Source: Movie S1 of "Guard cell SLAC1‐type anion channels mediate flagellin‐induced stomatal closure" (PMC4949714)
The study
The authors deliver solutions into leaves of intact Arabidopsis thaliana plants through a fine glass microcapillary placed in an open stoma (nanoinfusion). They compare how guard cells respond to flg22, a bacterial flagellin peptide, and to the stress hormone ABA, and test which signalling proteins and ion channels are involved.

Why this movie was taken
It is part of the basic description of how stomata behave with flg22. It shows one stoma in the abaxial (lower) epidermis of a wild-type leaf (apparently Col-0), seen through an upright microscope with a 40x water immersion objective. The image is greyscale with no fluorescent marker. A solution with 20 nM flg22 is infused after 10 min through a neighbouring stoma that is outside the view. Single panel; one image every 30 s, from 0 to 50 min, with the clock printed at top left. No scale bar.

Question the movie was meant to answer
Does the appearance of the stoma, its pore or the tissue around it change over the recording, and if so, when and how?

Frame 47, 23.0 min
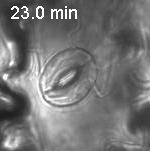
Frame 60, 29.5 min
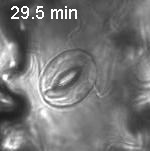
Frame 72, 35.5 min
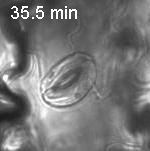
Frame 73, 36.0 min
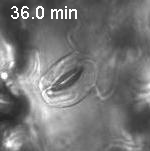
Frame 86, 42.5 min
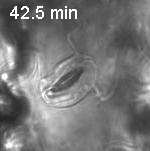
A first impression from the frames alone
The two guard cells yield unequally: the upper cell flattens into an angular outline while the lower keeps its curve. Seen: during the fast phase the upper cell's outer wall goes from a smooth arc to an almost straight edge with a corner near the pavement-wall junction, while the lower cell's contour changes little. This develops over many frames before the refocus at frame 73. Established: aperture depends on guard-cell turgor and on back-pressure from neighbours. Inference: the cells may lose solute unequally, receive different flg22 doses, or face neighbours of different turgor. The corner suggests that the anticlinal wall anchors the guard-cell wall while the span beside it gives way. Sister guard cells are usually treated as one unit, so a one-sided response is worth checking.

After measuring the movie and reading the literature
Only one guard cell caves in during closure
In the one leaf pore filmed here, closing after exposure to a bacterial peptide, one of the two guard cells narrows and straightens while its partner keeps almost the same outline and pore edge, so the pore is narrowed mainly by one cell; why is not known.

What cannot be tested comes first: this is one stoma in one movie (1 of 1), without a control recording, a second focal plane in parallel, or any measure of volume, pressure or flg22 dose. What follows describes that stoma only.

A stoma closes when its two guard cells lose solute and water. Here they do not change alike. After drift correction the upper cell's outer wall holds until about frame 58, then moves in 5.5 px (roughly 1.9 µm) by frame 72. The lower cell's wall moves in by about 1 px at most mid-span, and the upper moves more on 12 of 12 scan lines. Left-only and right-only drift corrections agree, and a separate outline trace gives a 21% loss of projected area above a fixed axis and 2-4% below. The difference continues in the new focal plane after frame 73. The first reader's observation stands, except for the corner: the wall near the junction itself moves in 3.8 px.

The inner walls add to this. At mid-pore the upper cell's edge crosses about 2 px towards its sister while the lower cell's edge hardly moves, on 4 of 4 lines. Beyond the pore ends the seam moves the other way, towards the upper cell. That is a bent cell becoming straight beside one that stays bent. The lower cell does not widen at mid-pore, which counts against the idea that it bulges into its sister.

Tilt or focus is the strongest optical rival, since upper-wall contrast rises during the event. It fits poorly: the seam at the pore ends and the outer wall move in opposite directions, and the real refocus shifts both outer walls outward by under 2 px. I hold one-sided deformation at about 85% and unequal turgor loss as its cause at about 65%. Dose, timing and stiffness remain untested; 20 nM flg22 is stated to be saturating.

The source paper plots mean aperture only (Figs 1c, 5, 7a, S2). Fig. 1b shows this stoma's flattened cell at 45 min without comment, and text and supplement never compare sister cells.

The kind of event is known. PMC6771588 shows that ABA ejected onto one Arabidopsis guard cell closes the pore by reshaping that cell while the other stays bent, and PMC11883054 models unequal sister pressures. What is left is a single measured example after flg22 was infused into the intercellular space. It is a modest result, and a reminder that an aperture curve does not tell which cell moved.

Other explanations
1. Tilt, sinking or shift of the upper side, about 12%. FOR: upper-wall contrast rises during the event; at mid-pore the upper outer wall and upper pore edge move the same way. AGAINST: those two move by different amounts (5.5 and 2.1 px), the seam at both pore ends moves the opposite way, and the true refocus moves both outer walls outward by under 2 px. Needs a z-stack.
2. Back-pressure from the upper neighbour on an equally deflating pair, about 12%. FOR: neighbours oppose guard cells (established). AGAINST: it does not readily draw the seam towards the pushed cell (inference). It may help the wall cave in once turgor falls. Neighbour pressure is untested.
3. Unequal wall stiffness or starting shape with equal turgor loss, about 10%. Not excluded; no volume or stiffness data.
4. Wall anchoring at the junction: perhaps 25% as a modifier of shape, low as the cause. FOR: the straight span lies beside the junction. AGAINST: that region moved 3.8 px and displacement falls smoothly towards both poles.
5. Unequal flg22 dose as the reason for unequal turgor, 20-30%. FOR: one-sided delivery gives one-sided closure. AGAINST: 20 nM is stated to be above saturation and infused into the intercellular space. The infusion site is out of view, so untested.
6. Registration error, under 3%.
These overlap: 4 and 5 are sub-causes, not alternatives to one-sided deformation.

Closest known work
PMC6771588 (New Phytol 2019; opened) is nearest. ABA ejected onto one guard cell in intact Arabidopsis leaves closed stomata (n = 9 in its average), 'mainly due to a change in shape of the guard cell close to the microelectrode, whereas the other guard cell remained bent'; it names an 'asymmetric response of guard cells in a stomatal complex'. Same: one-sided closure, and the same form of change. Different: ABA, deliberately local. Left as new: only that one stoma shows this form after flg22 infused into the intercellular space, with a frame-by-frame measurement.
PMC11883054 (New Phytol 2025; opened): models unequal sister pressure; kidney-shaped pores little affected. Same: sisters as separate pressure units. Different: models and anatomy of opening, barley and onion.
PMC13711088 (opened by keyword only): nothing on unequal sister closure in the passages returned.
Voss et al. 2018: seen only as a reference in PMC11883054; not opened.

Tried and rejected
- 'The lower cell bows or widens into the upper': rejected as a whole-cell claim; lower mid-pore width fell 3%. Only the seam at the pore ends moves that way.
- First pore-edge thresholds failed and a gradient version jumped between features. The half-height version works on most windows, but a noise dip inside the pore spoiled 0.40 and 0.45 at frames 22-30 and 0.45 and 0.50 at frames 50-56; those are not used.
- Seam trace at axis fraction 0.80 jumped to another line, dropped.
- Lower-wall tracking near the right pole is unreliable after frame 73.
- A corner exactly at the wall junction: not confirmed.
- Frames 1-20 differ optically, so there is no pre-infusion outline baseline.
- Ten literature searches found no flg22 report of unequal sisters; they cover titles and abstracts of open papers only.

